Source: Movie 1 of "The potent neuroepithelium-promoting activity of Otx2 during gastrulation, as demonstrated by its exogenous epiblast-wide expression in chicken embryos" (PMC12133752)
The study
The authors electroporate an Otx2 expression vector across the epiblast of cultured chicken embryos during gastrulation, and compare these embryos with controls by live imaging, transcriptomics and immunostaining.

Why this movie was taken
It is the control recording. The embryo received pCAGGS-EGFP plus an insert-free pCAGGS vector at stage 4/5 (about 19 h of incubation), so no exogenous Otx2. Green is EGFP in electroporated cells; extraembryonic area opaca cells can also be labeled. Single panel, widefield fluorescence, 2x objective, one frame per 10 min, played at 6 frames per second (1 s = 1 h), from after stage 6, when fluorescence became detectable. Frames were shifted and rotated to hold the head position and body axis fixed, hence the tilted black borders; anterior is presumably up. EGFP brightens with time and later frames saturate. The thin vertical line (magenta, later white) is not explained. No printed clock or stated scale.

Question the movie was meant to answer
How do labeled epiblast cells move and become distributed over time in a control embryo?

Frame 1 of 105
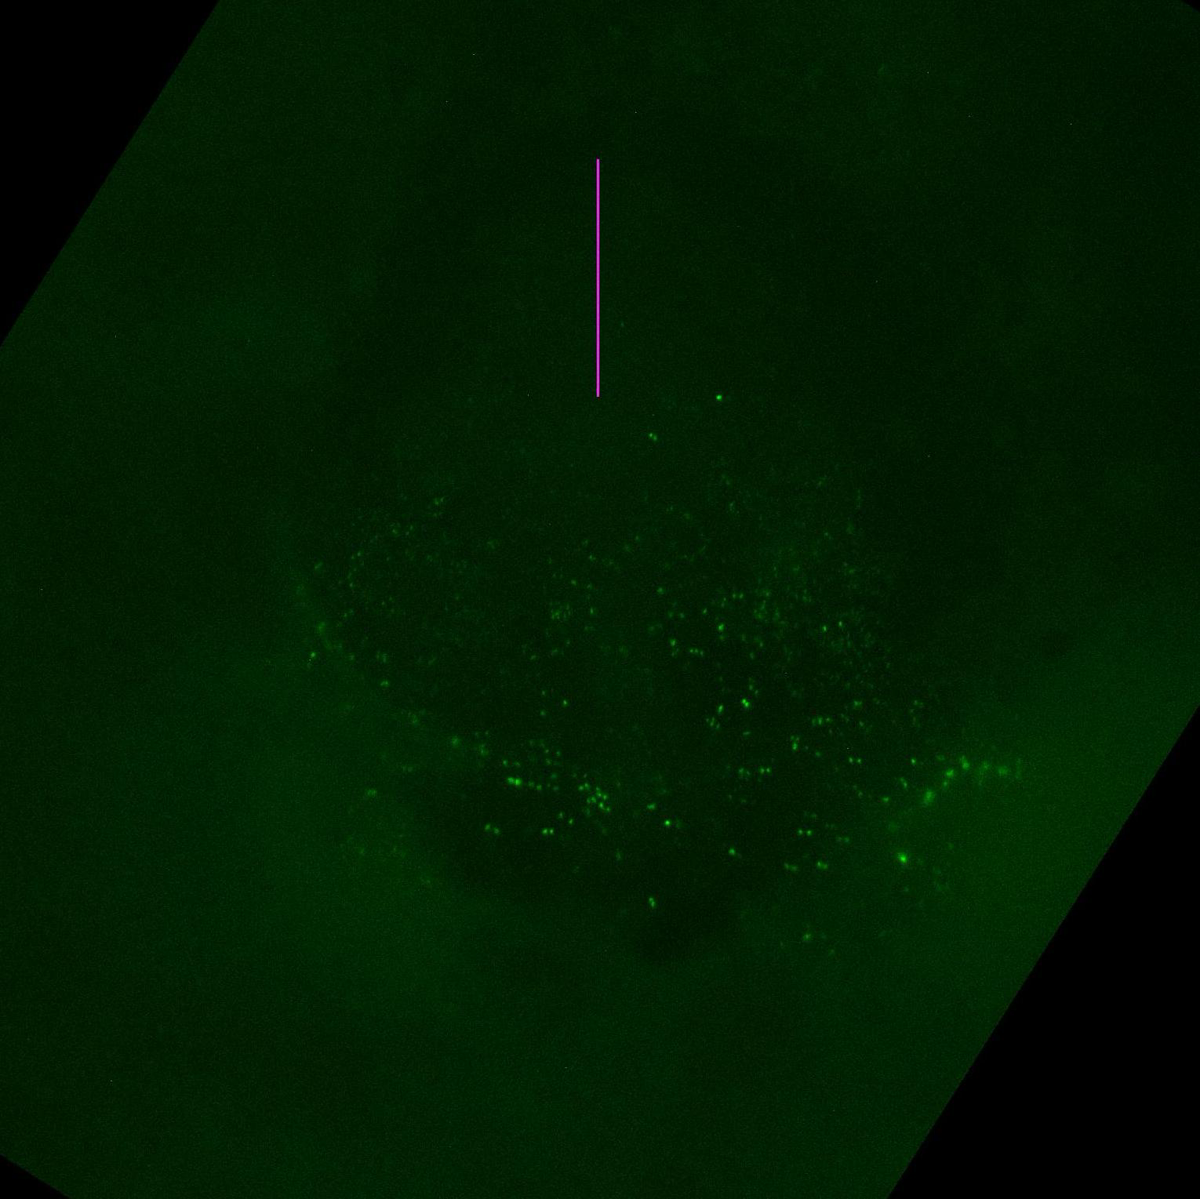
This is a chick embryo late in gastrulation: a disc in which the epiblast, an epithelial sheet, lies over forming mesoderm and endoderm and is ringed by the yolk-rich, extraembryonic area opaca. In chick embryos generally, epiblast cells at this time either ingress through the primitive streak to become mesoderm, or stay on the surface and converge toward the midline as neural plate while Hensen's node regresses and the axis elongates. Otx2 normally marks the anterior neural plate, the future forebrain and midbrain. Here no Otx2 is added, so the movie sets the baseline: where cells carrying only EGFP go when position and endogenous signals guide them.

At the start, EGFP has only just accumulated to detectable levels, hours after electroporation. The labelled cells form a sparse mosaic of separate points across the middle and posterior of the pear-shaped area pellucida, with very few anteriorly, and no axial or neural pattern is evident. Larger bright spots along its posterolateral borders are probably area opaca cells, and the diffuse glow there may be yolk autofluorescence. Many points sit in close pairs whose spacing and direction vary, while other bright cells stand alone, so a fixed optical duplicate does not explain them; some may be sister cells born since electroporation, others neighbours that both took up plasmid. Movement cannot be judged yet.

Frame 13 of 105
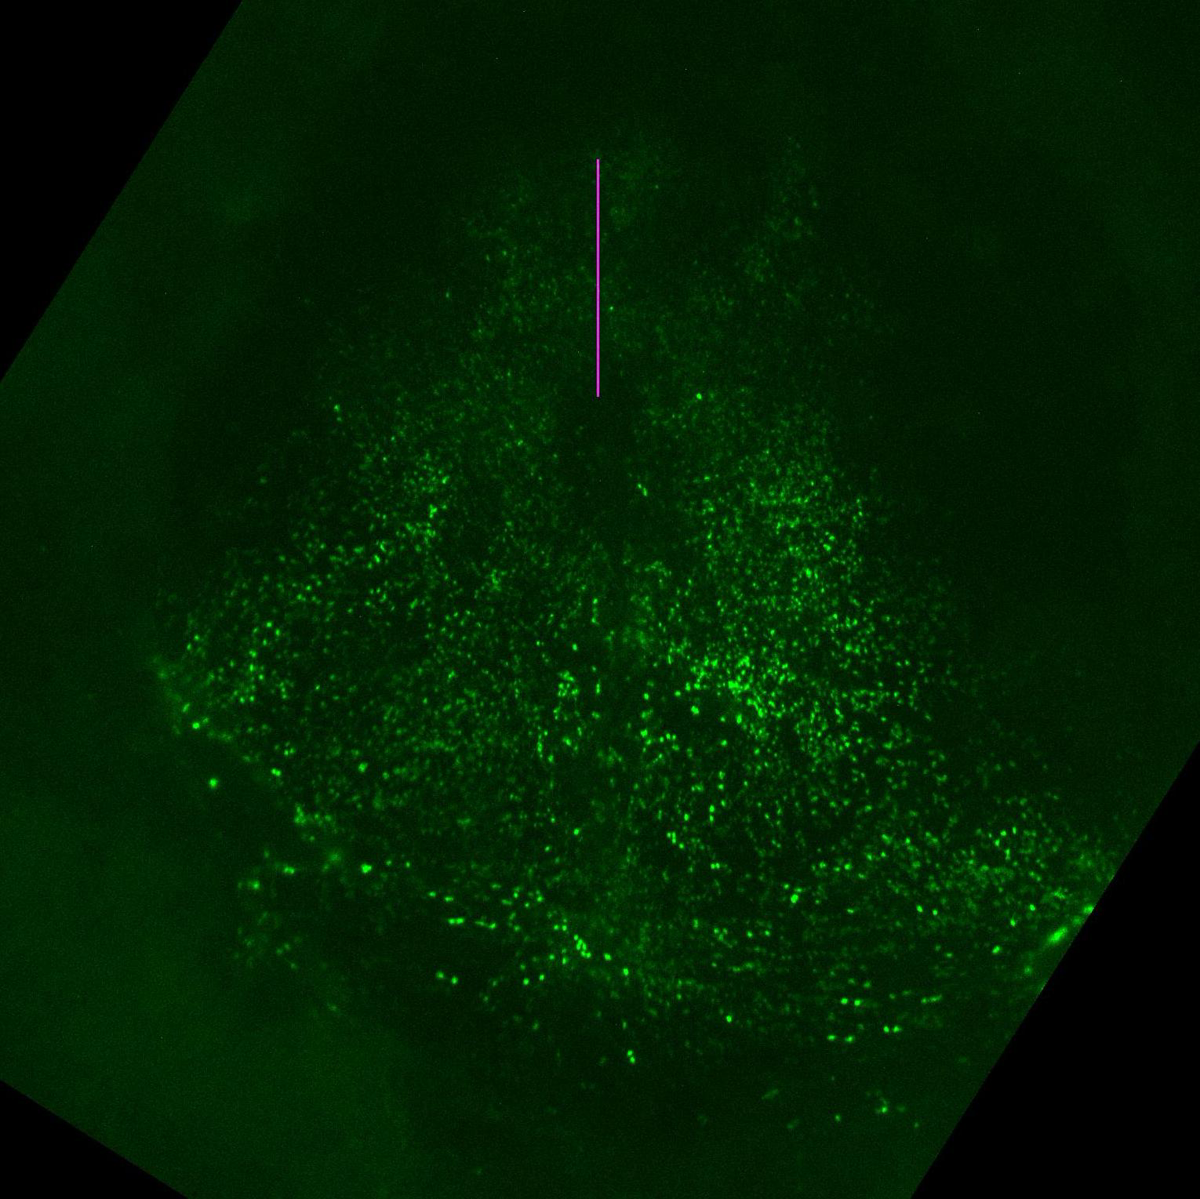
Over these two hours the embryo is already converging and extending while its electroporated cells keep accumulating EGFP. Dim cells brighten in place anteriorly, on both sides of the midline, without a visible stream arriving from behind. The sparse anterior labelling I noted at the start therefore mostly reflected weak expression, and the rise in visible cells cannot be read as proliferation.

Two movements follow each other. In the first ten-minute step the whole labelled sheet stretches in both directions, by nearly a fifth in width and about an eighth in length, which is too sudden and too general for growth; the blastoderm probably relaxed or spread on its support, or was disturbed. After that the flow changes character: the labelled fields on either side of the trunk midline approach each other by nearly a fifth, the right one moving more, while the tissue between head and tail lengthens by about as much. With the head held fixed, posterior cells shift steadily away from it. In other chick embryos at this age epiblast cells gather toward the axis, and spinal cord precursors then run backward along it (PMC10884098). Only the posterolateral border cells keep moving outward, as the area pellucida expands.

Labelled cells now form two broad lateral fields that narrow anteriorly, separated by a poorly labelled midline just behind the head, perhaps midline neural plate that took up little plasmid.

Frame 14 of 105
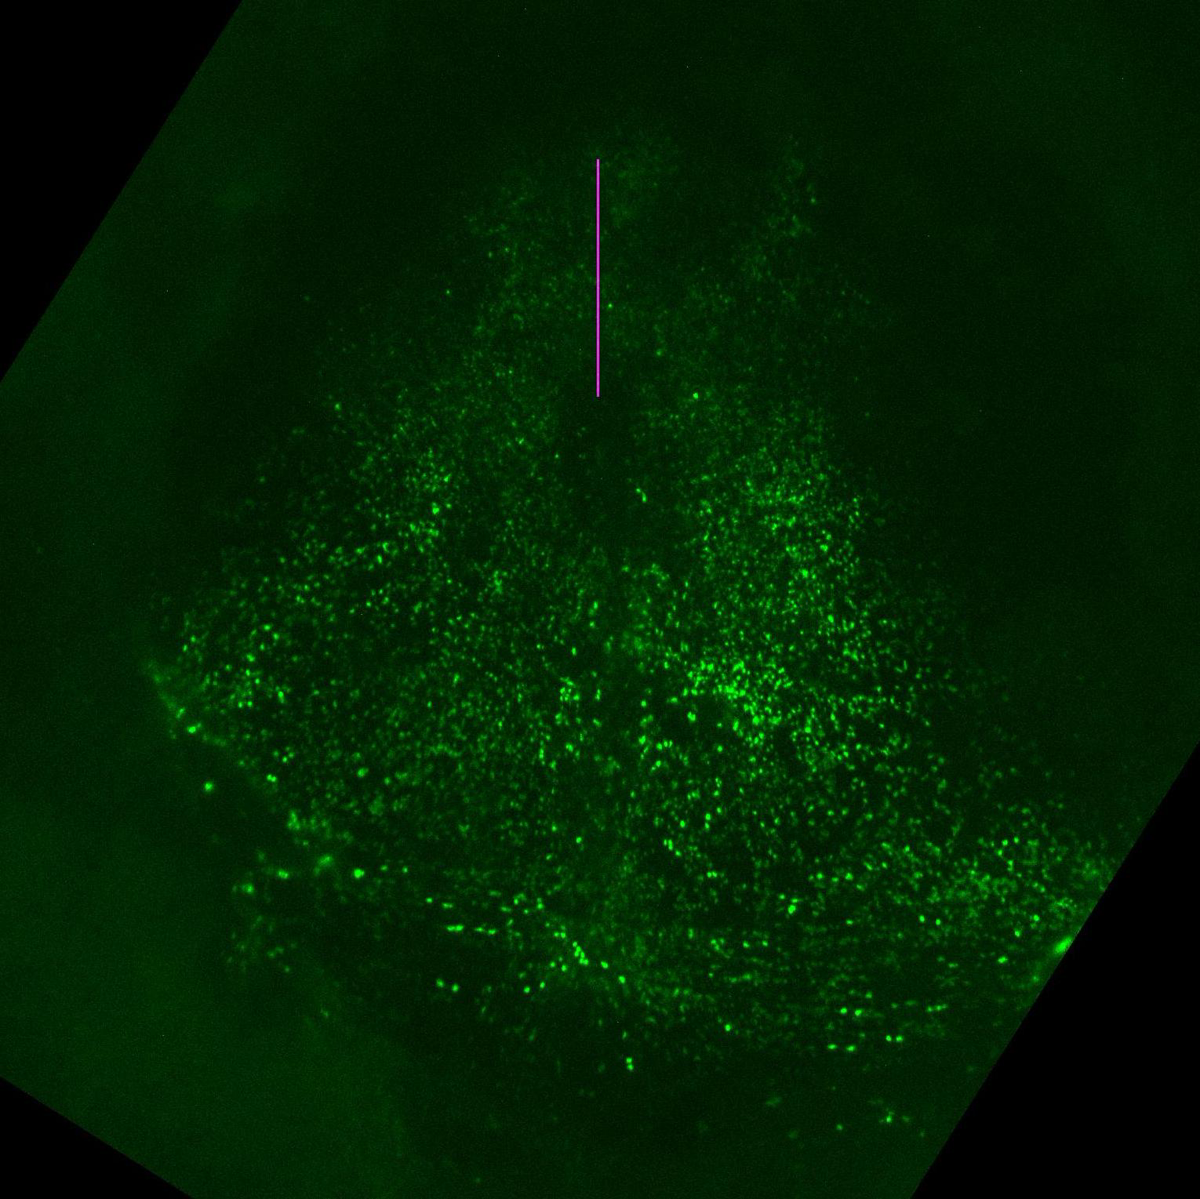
Even in ten minutes the embryo narrows and lengthens measurably, and it does so as a deforming tissue in which labelled cells are carried along rather than migrating independently. Cells in the anterior part of the labelled field hardly move relative to the fixed head. Around the dense right-hand patch they slip slightly posteriorly, and further back they slip more, by a similar amount across most of the posterior field. That gradient implies that stretch is concentrated in the tissue just behind the head, which carries the posterior embryo away as a block.

At the same time cells beside the midline move inward from both sides. A sideways alignment error would push both sides the same way, so this opposed movement is real convergence: the field narrows by about 1% and lengthens by about 2% in this one step. Recognisable clusters keep their neighbours, as expected of a cohesive epithelium, though cells in deeper layers cannot be distinguished here. Cells near the posterolateral borders still drift outward, consistent with continued area pellucida expansion. EGFP brightness and the poorly labelled midline are essentially unchanged.

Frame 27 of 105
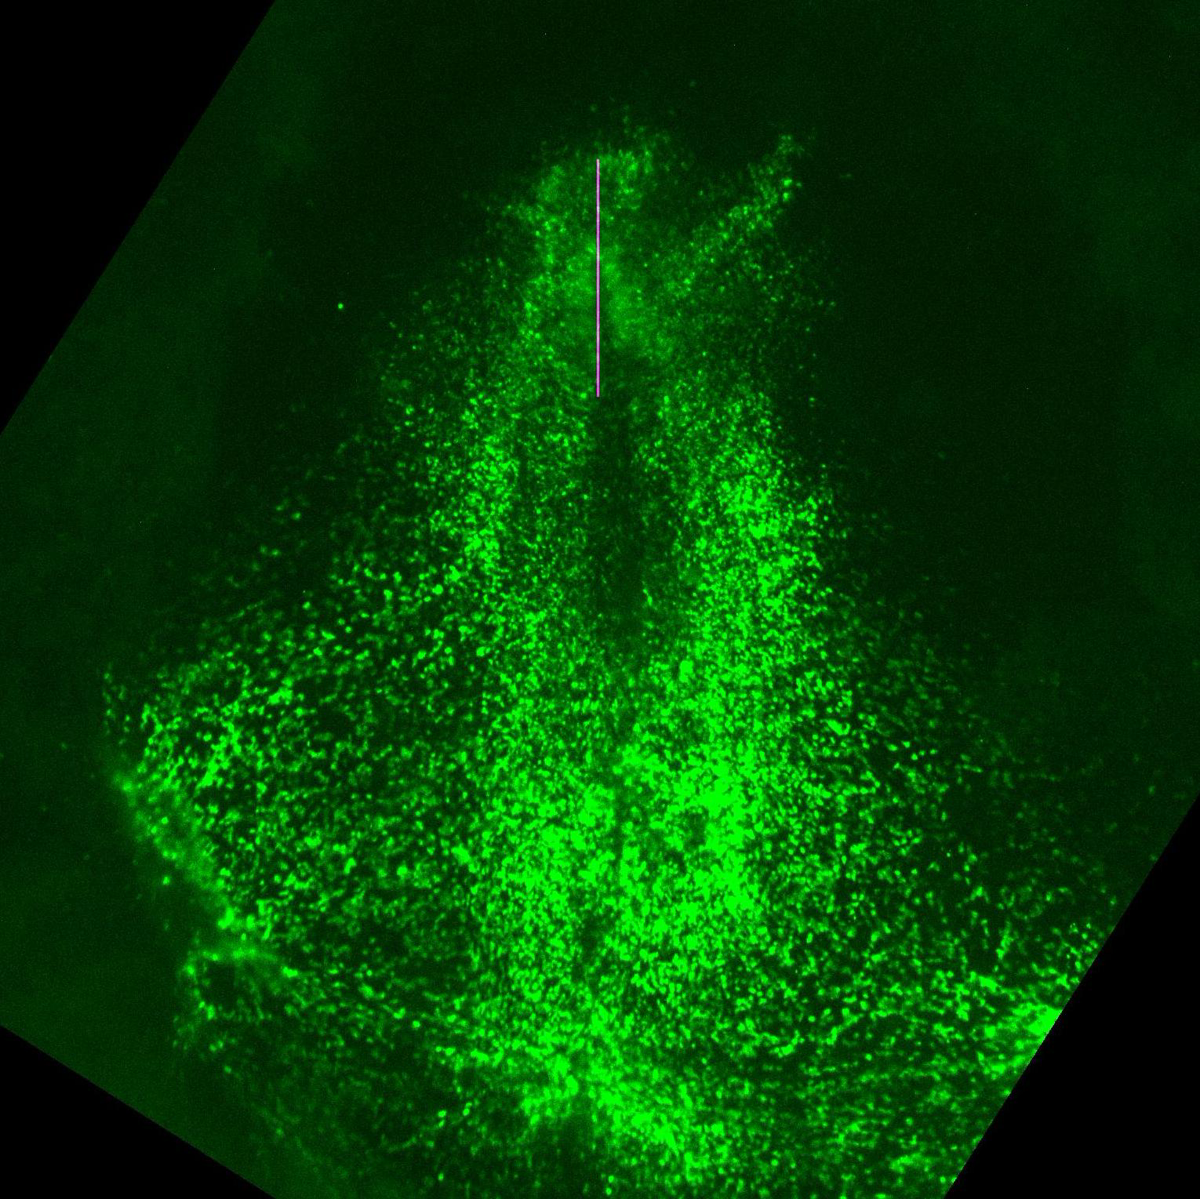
Convergent extension is now reshaping the embryo strongly: over about two hours, future axial tissue narrows toward the midline by roughly a quarter while it lengthens behind the head by more than a third. The dense cluster on the left edge of the labelled field moves clearly medially. The dense right-hand patch moves posteriorly and slightly inward, and the broad fields resolve into two longitudinal bands. EGFP is also rising steeply, so the evidence for convergence is these shifts, not the brightness. More lateral cells far back instead move outward and backward with the posterolateral border, thinning the labelling between; these are probably non-neural or extraembryonic epiblast.

The tissue does not slide back as one block. Just behind the head, sparse labelled cells in the poorly labelled midline stream backward while cells on either side mainly move inward, so the midline shears past its flanks. That lengthens the weakly labelled strip and fits midline tissue extending in the wake of a regressing node; in other chick embryos the spinal cord precursors also run backward fastest along the midline (PMC10884098). At head level, cells move inward and slightly forward, as reported there for brain precursors. The narrow dark slit further back is probably the streak or its groove.

In the head, labelled cells sharpen into an oblique strip on the right, perhaps a neural plate border or early fold. The blurred midline glow suggests tissue at another depth.

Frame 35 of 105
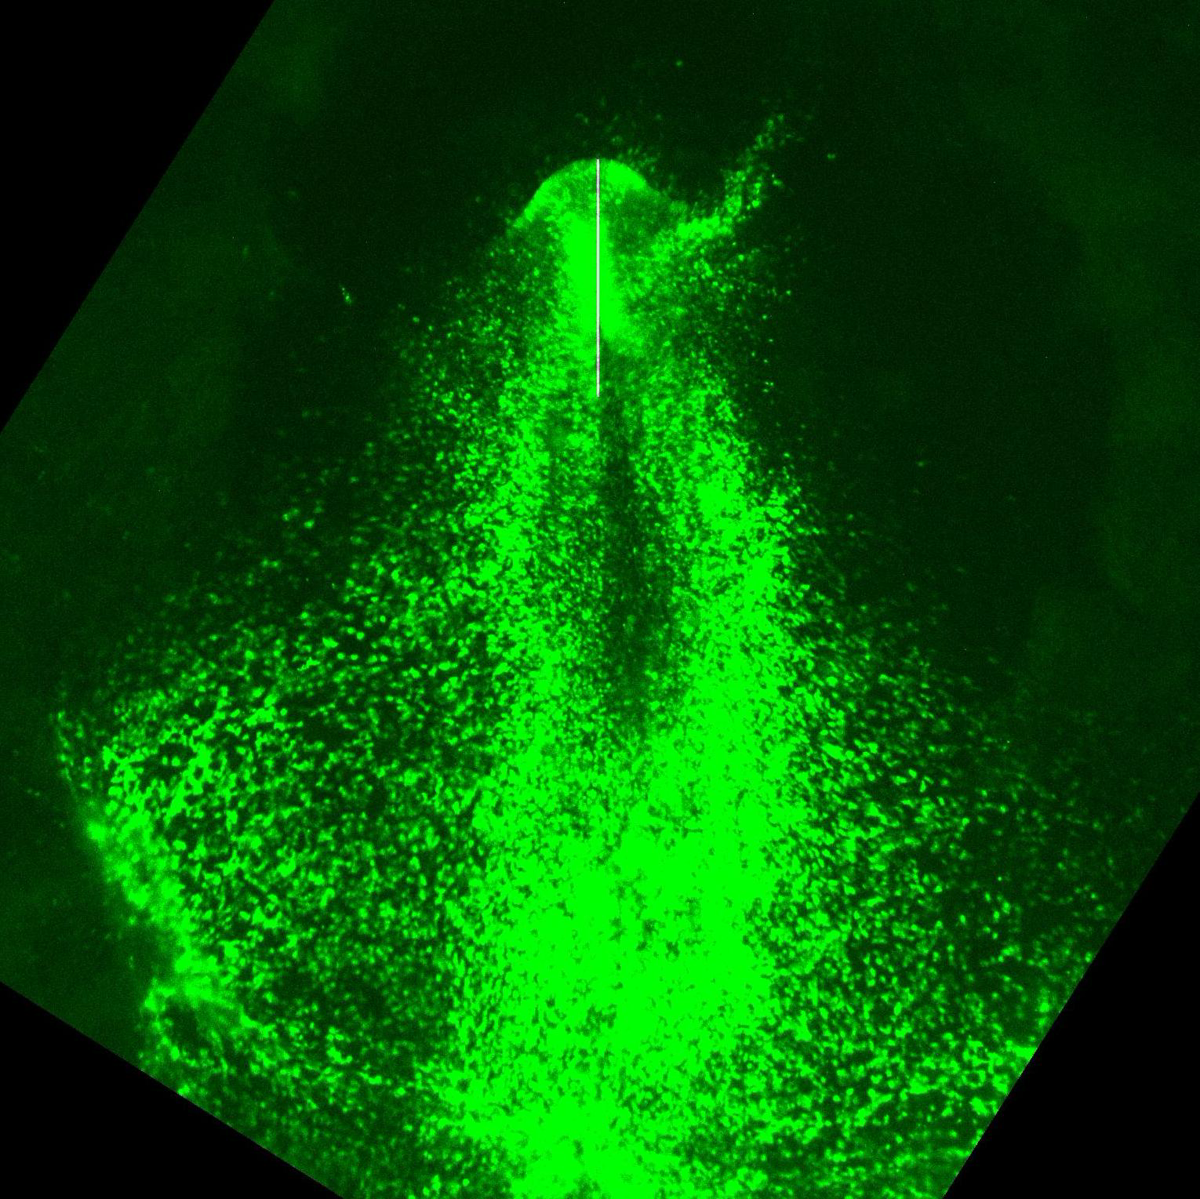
The front of the embryo is now folding into a head. Over these 80 minutes the scattered anterior cells resolve into a smooth, sharply edged crescent, probably the head fold and anterior neural plate bending out of the flat sheet: folding stacks labelled cells along the line of view, so signal rises faster here than EGFP accumulation alone would explain. Behind it the blurred midline glow first resolves into two diffuse stripes, close together in front and diverging backward, which then join from the front backward into one dense rod. This is probably the two sides of the neural plate rising and drawing together over a groove, although brightening alone could hide a remaining gap and underlying tissue cannot be excluded. The oblique strip on the right condenses and bends, its inner part drawn toward the head while its outer end stays put, as expected of ectoderm tethered to a rising fold.

At head and neck level both bands move medially by about as much again, and the poorly labelled midline keeps streaming backward past flanks that hardly move lengthwise, so convergence and elongation continue together. The left posterolateral border keeps moving outward and backward. Saturation now hides the posterior slit, so its fading does not show closure.

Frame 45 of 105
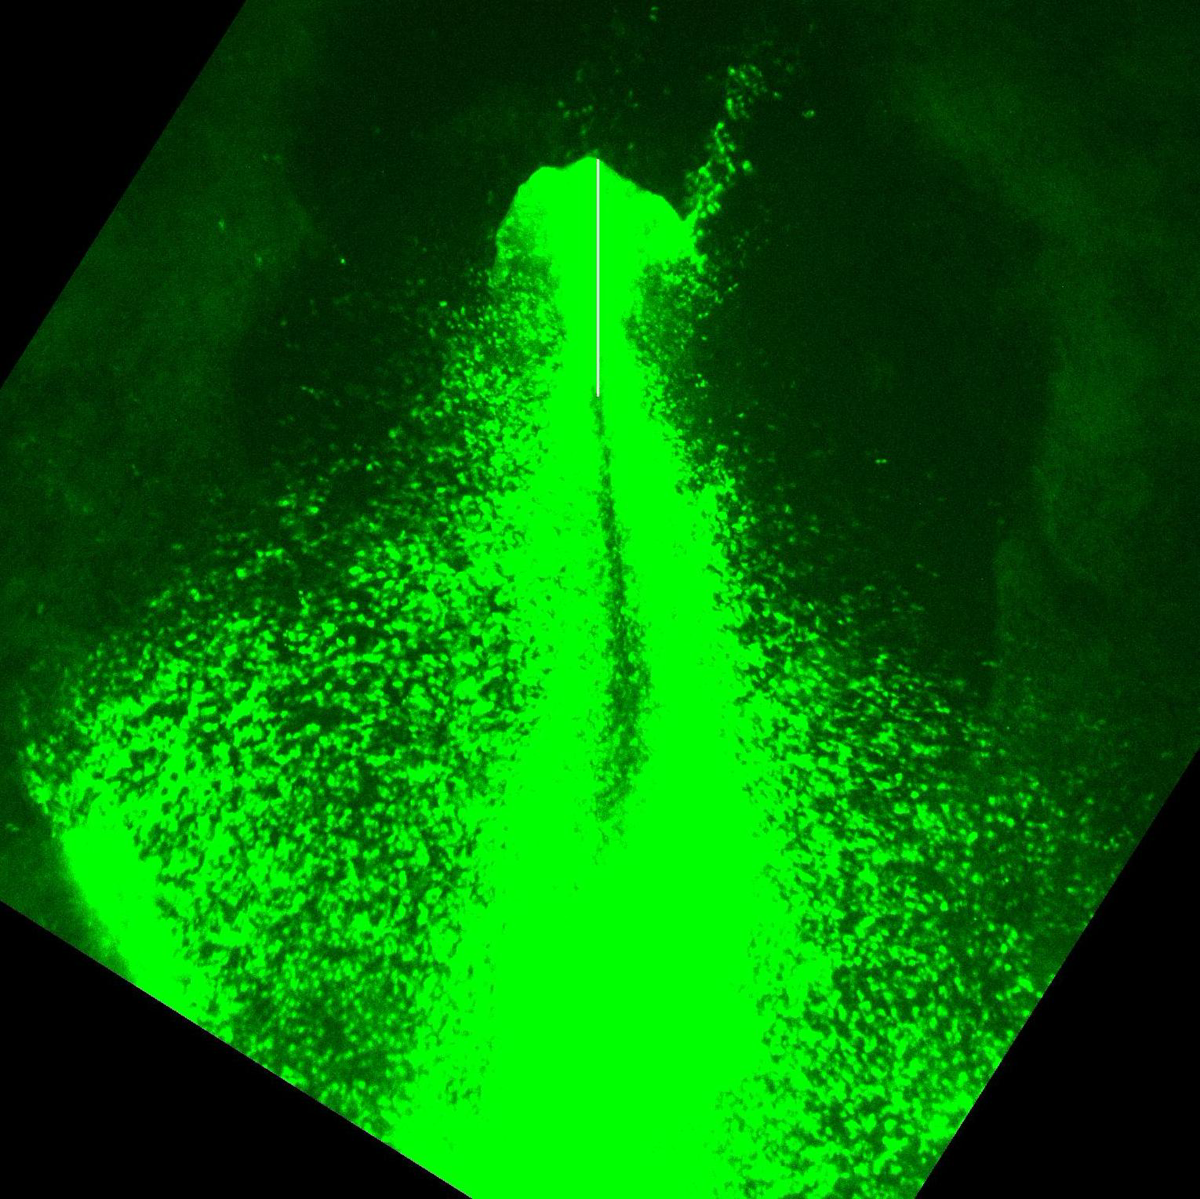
The head fold is growing into a lobed, sharply bounded cap, while the axial tissue behind it narrows further and lengthens. Over these 100 minutes the anterior crescent fills in and broadens to both sides above a narrower neck, probably as the anterior neural plate bends up and its folds rise. Saturation hides the interior, so I cannot tell whether the folds have met. The inner part of the right-hand ectodermal strip is now drawn up to the head's margin; its outer part remains a thin tail.

The poorly labelled midline narrows to a slit, to less than half its width just behind the head and later farther back, while its posterior end retreats from the head. Bright flanks could mask some of the gap, but both sides also move medially, supporting real convergence. The front-first narrowing suggests deepening of the neural groove, with continued node regression behind. The inward movement reaches beyond the axis: on the right, scattered ectoderm beside the neck and anterior trunk moves medially as fast as the band's edge, and less so farther out. Such cells may become surface ectoderm; in other chick embryos, head ectoderm precursors also gather toward the midline over long distances (PMC9017232). The right area opaca border beside the trunk comes inward too. Only farther back do cells stay scattered, with the left border still moving outward.

